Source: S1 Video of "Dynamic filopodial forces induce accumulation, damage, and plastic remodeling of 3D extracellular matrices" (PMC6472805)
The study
The authors embed human cells in fluorescently labelled collagen I or fibrin gels, image the gels by confocal microscopy, compute matrix displacements by image correlation, and compare them with computer models of fibre networks and of continuous material.

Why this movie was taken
Other experiments began with cells pre-treated with Cytochalasin D, which blocks force generation and must then be washed out. Here that pre-treatment was not used, and imaging began shortly after seeding. An MDA-MB-231 breast cancer cell expressing LifeAct (F-actin label) sits in 3 mg/mL collagen. Grey: maximum intensity z-projection of the confocal images. Transparent colour overlay: size of the cumulative displacement, colour bar 0 to 12 µm; arrows: displacement field. The colour map is cropped to exclude possible boundary artifacts. Black line: cell boundary traced from the LifeAct signal, drawn only in the first and last frames. 120 s between frames, 33 frames; no clock printed. Scale bar 4 µm.

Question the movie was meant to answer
Does the collagen around the cell become displaced, and if so where, in which direction, by how much and on what timescale?

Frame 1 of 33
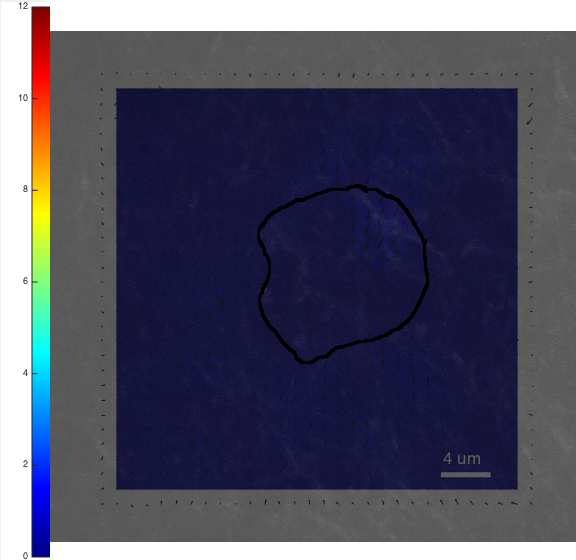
The system is a single breast cancer cell held in a mesh of collagen I fibres that it can grip and pull. In cells like this, integrins bind collagen and connect it to F-actin. Myosin II contracts that actin, and protrusions can also haul fibres inward as they retract. A fibrous gel can carry such pulls well beyond the cell, because fibres under tension align and stiffen while compressed ones buckle. Crosslinks that slip or rebind can make the deformation permanent. With no Cytochalasin D pre-treatment, actin has not been deliberately disabled, so the movie asks how a freshly seeded cell begins to load its matrix.

The cell is still compact and roughly 14 µm across, with a shallow indentation on one flank, a blunt corner and no long protrusions, as expected soon after seeding. The collagen has hardly moved: cumulative displacement is near zero on the 12 µm scale. Yet the small arrows beyond the upper and lower edges already point mostly toward the cell. Opposing directions are hard to explain by drift of the whole gel, so traction has probably just begun, though displacements this small are close to noise. The brighter collagen within the upper outline may lie above or below the cell, since this is a projection.

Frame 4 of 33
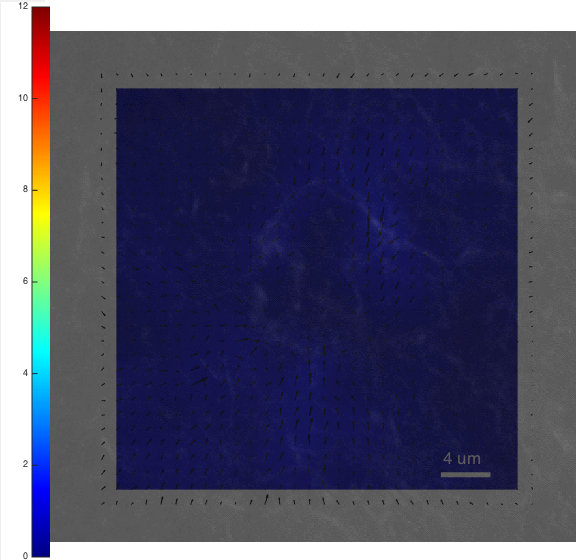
The cell is now pulling on its matrix in a sustained way, which strengthens the earlier guess that traction had begun. Over about 6 minutes, arrows on opposite sides have lengthened and kept pointing inward. Displacement became clearest first in the collagen at the upper right flank, reaching about 1.4 µm within the first 2 minutes, then below and to the lower left, while the gel to the right has barely moved. The cell therefore probably pulls through a few well-anchored sites rather than evenly around its surface. Elsewhere cumulative movement is still only about 1 µm or less, yet collagen some 11 µm below the cell also shifts toward it, consistent with fibres transmitting the load.

A collagen strand at the upper right flank has become more distinct, and a faint collagen rim now partly surrounds the cell region. Adhesions may be gathering fibres there, though strands shifting in depth could also brighten the projection. Actomyosin contraction and retracting protrusions remain equally possible, since the cell boundary is not traced here.

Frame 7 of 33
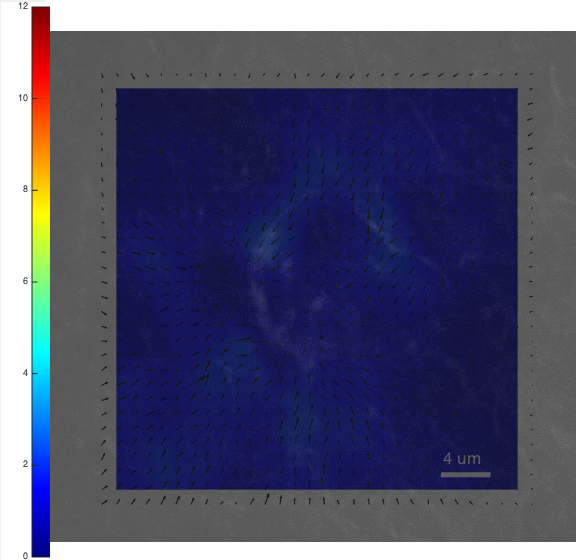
The cell keeps drawing collagen in, and its load now reaches the matrix on most sides. By about 12 minutes, cumulative displacement has risen to about 2 µm in patches beside both upper flanks, at the lower left and below. The upper left flank, which lagged at frame 4, has overtaken the upper right. Collagen about 13 µm away at the lower left also moves inward, strengthening the case for transmission through fibres. The gel to the right still lags, so the pull remains uneven.

The collagen rim on the left has sharpened into a continuous band that now bridges the indentation seen in the first outline, perhaps because the cell has bulged to fill it, and its lower corner ends in a point below. Fibres are probably being compacted against the cell there. At the upper left, though, collagen moves obliquely along the flank, and gel about 8 µm left of the cell moves slightly more than the gel between. Converging fibres may buckle in that gap, although poor image correlation could also lower the measured value. Steady actomyosin contraction fits this gradual build-up, but repeated protrusion and retraction would too.

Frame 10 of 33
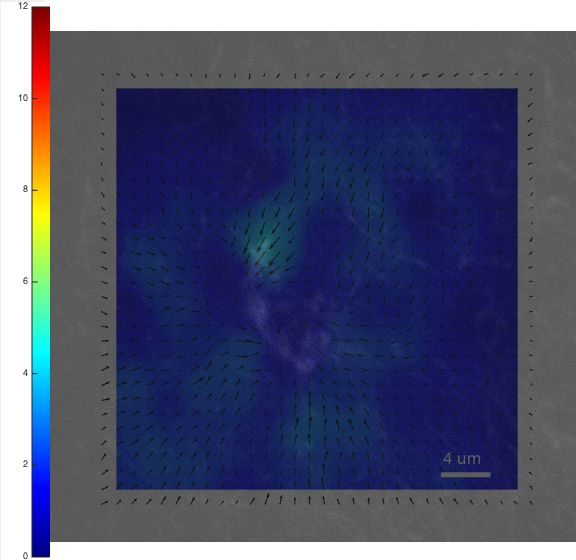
The cell is now gathering collagen from nearly all sides, including the right side that had lagged. Over these 6 minutes, the gel beside its lower right flank began moving inward, mostly in the last 4 minutes, and weaker inward arrows now extend farther right. New adhesions may have engaged there, or slack fibres may have straightened enough to carry load.

The pull remains uneven: cumulative displacement reaches roughly 4 µm at the upper left flank, against about 2–3 µm below. Collagen there heads obliquely toward the left rim, while the rim shortens and thickens and a new dense patch forms beside its lower point. This suggests fibres are being compacted around the lower half of the original cell region, rather than drawn evenly toward its centre.

Displacement grows without obvious recoil between frames, favouring sustained contraction, although protrusion cycles shorter than 2 minutes, or crosslink slippage that retains each pull, could look the same.

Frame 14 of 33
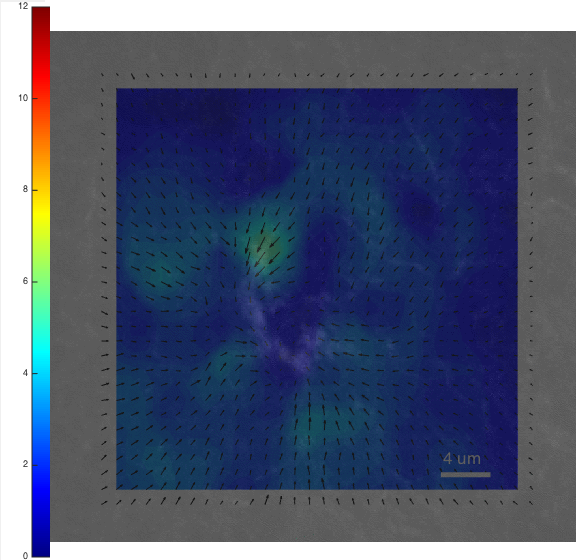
The cell keeps reeling in collagen without a visible pause or recoil. Over these 8 minutes, peak displacement at the upper left flank climbs from about 4 to 5.4 µm, somewhat slower than in the previous 6 minutes but already more than a third of the original cell width. Such steady accumulation fits ongoing actomyosin contraction with adhesions holding the fibres, although rapid protrusion–retraction cycles remain possible.

The gel about 8 µm to the left now shifts some 3.4 µm toward the cell, still more than the gel between. Meanwhile the outer edge of the collagen band has moved the other way, about 0.6 µm outward in these 8 minutes and over 1 µm since it formed. The cell's left side is therefore probably advancing to meet the incoming gel, squeezing and perhaps buckling the fibres between. The lower and lower right gel also gains inward displacement, while the dense collagen below tightens into a sharper V whose tip barely moves. Fibres are probably converging on this region and packing together.

Far right gel still moves little. Whether the compaction is permanent cannot be judged while the cell is still pulling.

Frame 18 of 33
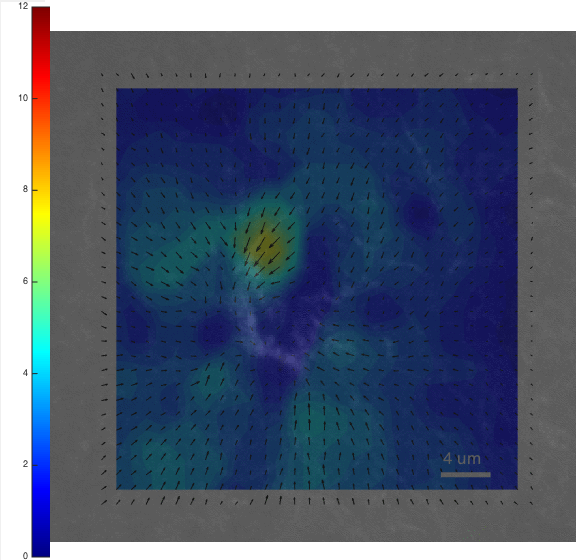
The cell keeps hauling collagen in at an undiminished rate: peak displacement at the upper left flank rises from about 5.4 to 7.3 µm in 8 minutes, slightly faster than before. Tensed collagen stiffens, so a fixed force should bring the gel toward a plateau. None appears at this flank by about 34 minutes, so force is probably still building, crosslinks are yielding, or the cell is repeatedly re-gripping fibres. At the upper right, by contrast, a strand that had been drawn in by roughly 2.5 µm has stopped advancing.

The pull also recruits more matrix. Displacement around 4 µm now forms a bridge between the upper left flank and the gel farther left, so lagging collagen persists only in the lower part of that gap. Gel below and to the lower left also moves farther inward, while the far right stays nearly still.

The left collagen band brightens and its outer edge has moved outward by about 2 µm in all since it formed, consistent with a cell flank advancing into incoming fibres. Beside it, a small pocket falls from about 2 to 1.4 µm while surrounding collagen moves in; the advancing band may be pushing that gel back, though crowded fibres could also defeat the correlation.

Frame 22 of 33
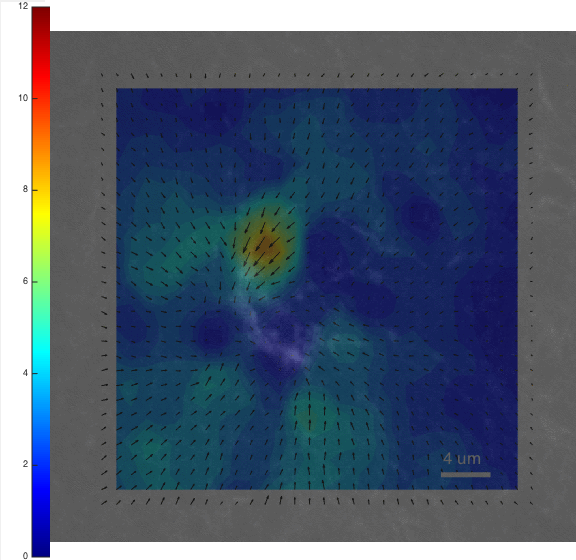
The cell still gathers collagen on most sides, but its hold on the upper right is loosening. There, the bright strand that had been drawn inward now travels back outward by about 1 µm, and a thinner strand crossing the cell region swings the same way by about 1.5 µm, losing its continuous link with the dense collagen at its inner end. Cumulative displacement within this upper right part of the cell region falls from about 3 to 2 µm as the strands move, while gel farther out does not fall back. The visible return of fibres points to real local recoil, most simply an adhesion slipping or a fibre link parting; a protrusion pushing the strands outward is also possible. This ends the stretch without recoil.

Peak displacement at the upper left flank still rises, from about 7.3 to 8.6 µm in 8 minutes, slower than before, and the gel below climbs from roughly 4.1 to 4.9 µm. Force transmission therefore continues there, though the strongest pull may be starting to level off. The right arm of the dense V shortens, leaving a compact cup of collagen.

The low-displacement pocket left of the band persists beside moving gel, at about 1.3 µm.

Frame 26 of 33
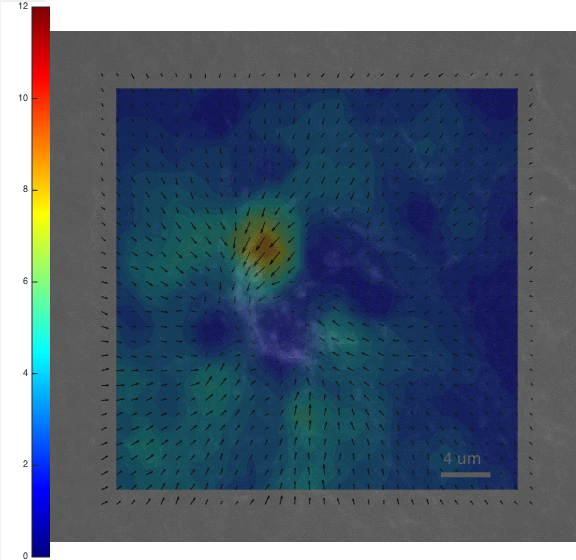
The cell's strongest pull has reached a plateau, while its lower right side keeps drawing collagen in. Peak displacement at the upper left flank stays between 8.6 and 8.7 µm over these 8 minutes, after gaining 1.3 to 2 µm per 8 minutes earlier. The stretched fibres have probably stiffened until their resistance balances the cell's force, or the compacted collagen leaves little room to move. Wholesale loss of contraction is less likely, because the band keeps brightening and the gel below holds near 5 µm.

At the lower right flank, displacement climbs from about 3.7 to 4.3 µm, and weak inward movement reaches farther into the right-hand gel. Collagen thickens along that side of the cup, suggesting that adhesions there still gather fibres.

The recoil at the upper right comes to rest: the bright strand moves outward a little more by frame 24 and then holds, having given back about half of its inward travel. The load lost there was therefore local and limited, and other attachments probably still hold these fibres. Collagen patches brighten and persist within this low-displacement zone, where strands have bunched or shifted in depth, which may also disturb the correlation.

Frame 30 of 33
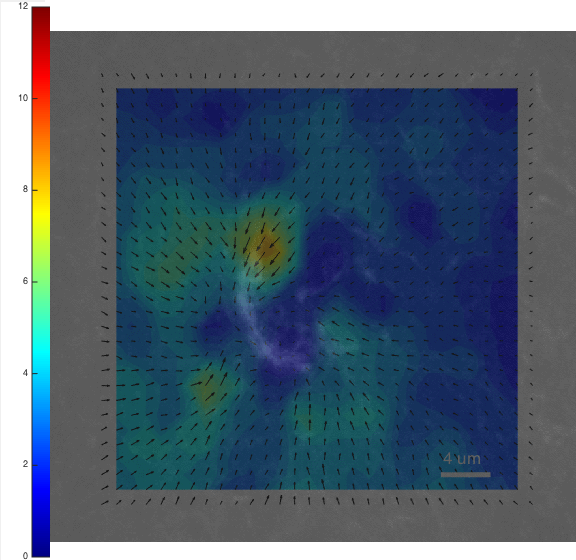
The cell is still contracting its matrix, but the main gain has moved to its left and lower left. Peak displacement at the upper left flank eases slightly, from 8.6 to about 8.4 µm, while gel farther left climbs from about 4.7 to 5.4 µm and a patch at the lower left from about 4.6 to above 6 µm, both moving toward the cell. My earlier idea that stiffened fibres balance the cell's force therefore does not hold for the whole gel. Near the upper left flank, the upper end of the collagen band, which had been sliding down along the cell, now creeps back up by roughly half a micrometre to 1 µm. Fibres there may be slackening slightly, or newly packed fibres may be lengthening the band.

The left collagen band becomes brighter and a smoother, more continuous arc running into the base of the cup, as expected if incoming fibres are compacted and perhaps aligned along it. Below the cell, strong displacement spreads sideways rather than rising. The lower right flank stops gaining and holds near 4.2 µm, without general recoil, so most of the load is still held.

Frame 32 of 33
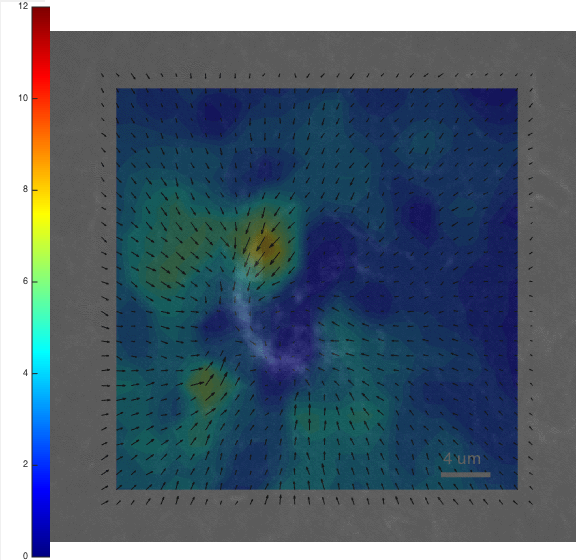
The cell is now mostly holding its gathered collagen rather than adding to it. Over these 4 minutes, peak displacement at the upper left flank eases a little further, to about 8.2 µm, the gel farther left edges up to about 5.6 µm, and the lower left patch stays just above 6 µm. Inward displacement persists on most sides at about 62 minutes, so contractile force and matrix resistance are probably close to balance, with minor local adjustments. The gradual easing at the strongest site is small, about 6% of its highest value, and could reflect slight slackening of fibres there or accumulated error in the summed displacement.

The lower right flank holds near 4.1 µm, a change too small to call a slip. A collagen strand there dims as the adjacent right side of the cup becomes denser; the strand could be folding into the cup or shifting in depth. Gel below stays displaced by nearly 5 µm, arguing against general relaxation. Whether the compaction is permanent remains untested, since the cell has not released its load.

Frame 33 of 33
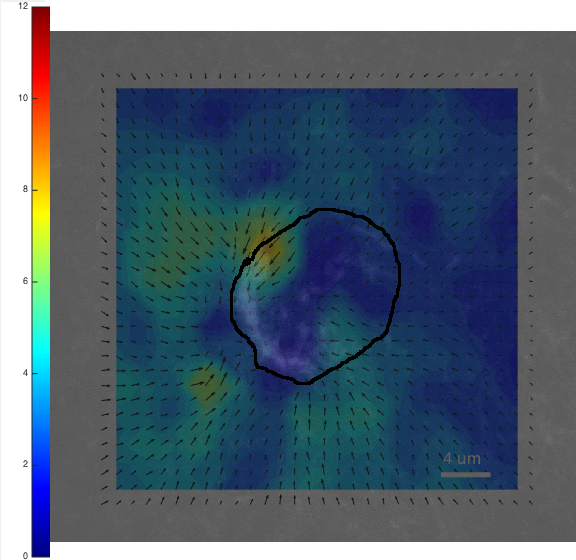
The cell ends the hour holding its gathered collagen while staying compact. Its final F-actin outline is still about 14 µm across, with a blunt lower left corner and no long protrusions, but it has shifted nearly 3 µm toward the lower left. A cell of nearly unchanged width cannot draw collagen in by several micrometres through shrinkage alone. It more likely hauls fibres along its surface, through actomyosin-driven cortical flow or short protrusions that grip and retract, although neither is resolved here. In fibroblasts in collagen, protrusions that extend and retract without migration do drive early matrix contraction (PMC2764386).

The collagen band and cup follow the inside of the left and lower left outline, so in this projection the packed collagen probably lies partly over or under the cell, as does part of the upper left peak. The band's earlier outward movement of about 2 µm fits the outline's shift, so the cell's left flank probably advanced with it.

Displacement barely changes in this last step. Overall, collagen moved inward from most sides, including gel over 10 µm away; the peak built up over about 42 minutes, held near 8.6 µm, then eased to about 8.1 µm. Without force release, permanence remains untested.

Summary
A breast cancer cell grips collagen I fibres and pulls them in. From other work, integrins link fibres to F-actin, which myosin II contracts; these molecules are not resolved here. Fibres stiffen in tension and buckle in compression, which carries deformation far from a cell (PMC11244807). Inward displacement was faint at 0 min and near noise, and about 1 µm by 6 min, with 1.4 µm at the upper right flank. By 18 min collagen moved in from nearly all sides, with a peak of about 4 µm at the upper left flank. The peak reached about 7.3 µm at 34 min and 8.6 µm at 42 min, held until about 50 min, then eased to 8.1 µm, while gel on the left and lower left kept gaining until about 60 min. Collagen gathered into a dense band and cup, which the final outline (64 min) places within the cell's projection. The band's outer edge moved about 2 µm outward between about 10 and 34 min, against the incoming gel. At the upper right, between about 34 and 46 min, strands that had been drawn in moved back outward by 1 to 2 µm and then held, a local recoil. The cell stayed compact, about 14 µm across. The plateau probably reflects packed or stiffened fibres balancing force, although correlation may also saturate. There was no general recoil.

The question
Yes. Collagen moves mostly toward the cell, including gel over 10 µm from its edge. Displacement is uneven: up to about 8.7 µm at the upper left flank, 6 µm to the left and lower left, 5 µm below, and about 2 µm at the far right. Directions converge on the lower left collagen band rather than exactly on the cell centre. Motion is detectable within 6 min (frame 4), widespread by 18 min (frame 10), and at its peak by 42–50 min (frames 22–26), then mostly held to frame 33. Several individual strands to the left, right and upper right can be followed inward by 2 to 3.5 µm, close to the mapped values. At the upper left, however, the visible end of the band slides only about 3.5 µm, less than half the mapped peak, and one strand below moves about 1.6 µm where the map shows about 4. The largest values may therefore overstate how far any one fibre travelled. The movie answers clearly for this cell, without Cytochalasin D pre-treatment. It cannot establish mechanism, permanence or generality: there is no force release or untreated-gel control, and dense regions may be mismeasured.

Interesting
1. The traced outline shifts nearly 3 µm toward the lower left, where collagen is densest, and loses its indentation. The collagen band on that flank moved outward early, while the gel was still coming in. The cell may pull itself toward fibres it has gathered. The shift is clear between two outlines; the cause is a guess. Continuous LifeAct imaging with collagen tracking would show which moves first.

2. The peak displacement runs obliquely along the upper left flank, not toward the cell centre, and the visible collagen there slides along the flank for about 3.5 µm, then creeps back by up to 1 µm late in the movie. Fibres may be hauled along the surface by cortical flow or short protrusions, and a displacement summed at one place may count successive fibres passing it. Moderately sure of the direction, unsure of the mechanism. Fast 3D imaging of actin, adhesions and fibres, with myosin II or Arp2/3 inhibition, could separate these.

3. The upper right strands recoil locally while the rest of the gel stays loaded. An adhesion or fibre link probably gave way, although a protrusion could have pushed them out. Sure of the movement, unsure of the cause. Labelled adhesions imaged together with the fibres would show whether a contact is lost just before the strands move back.

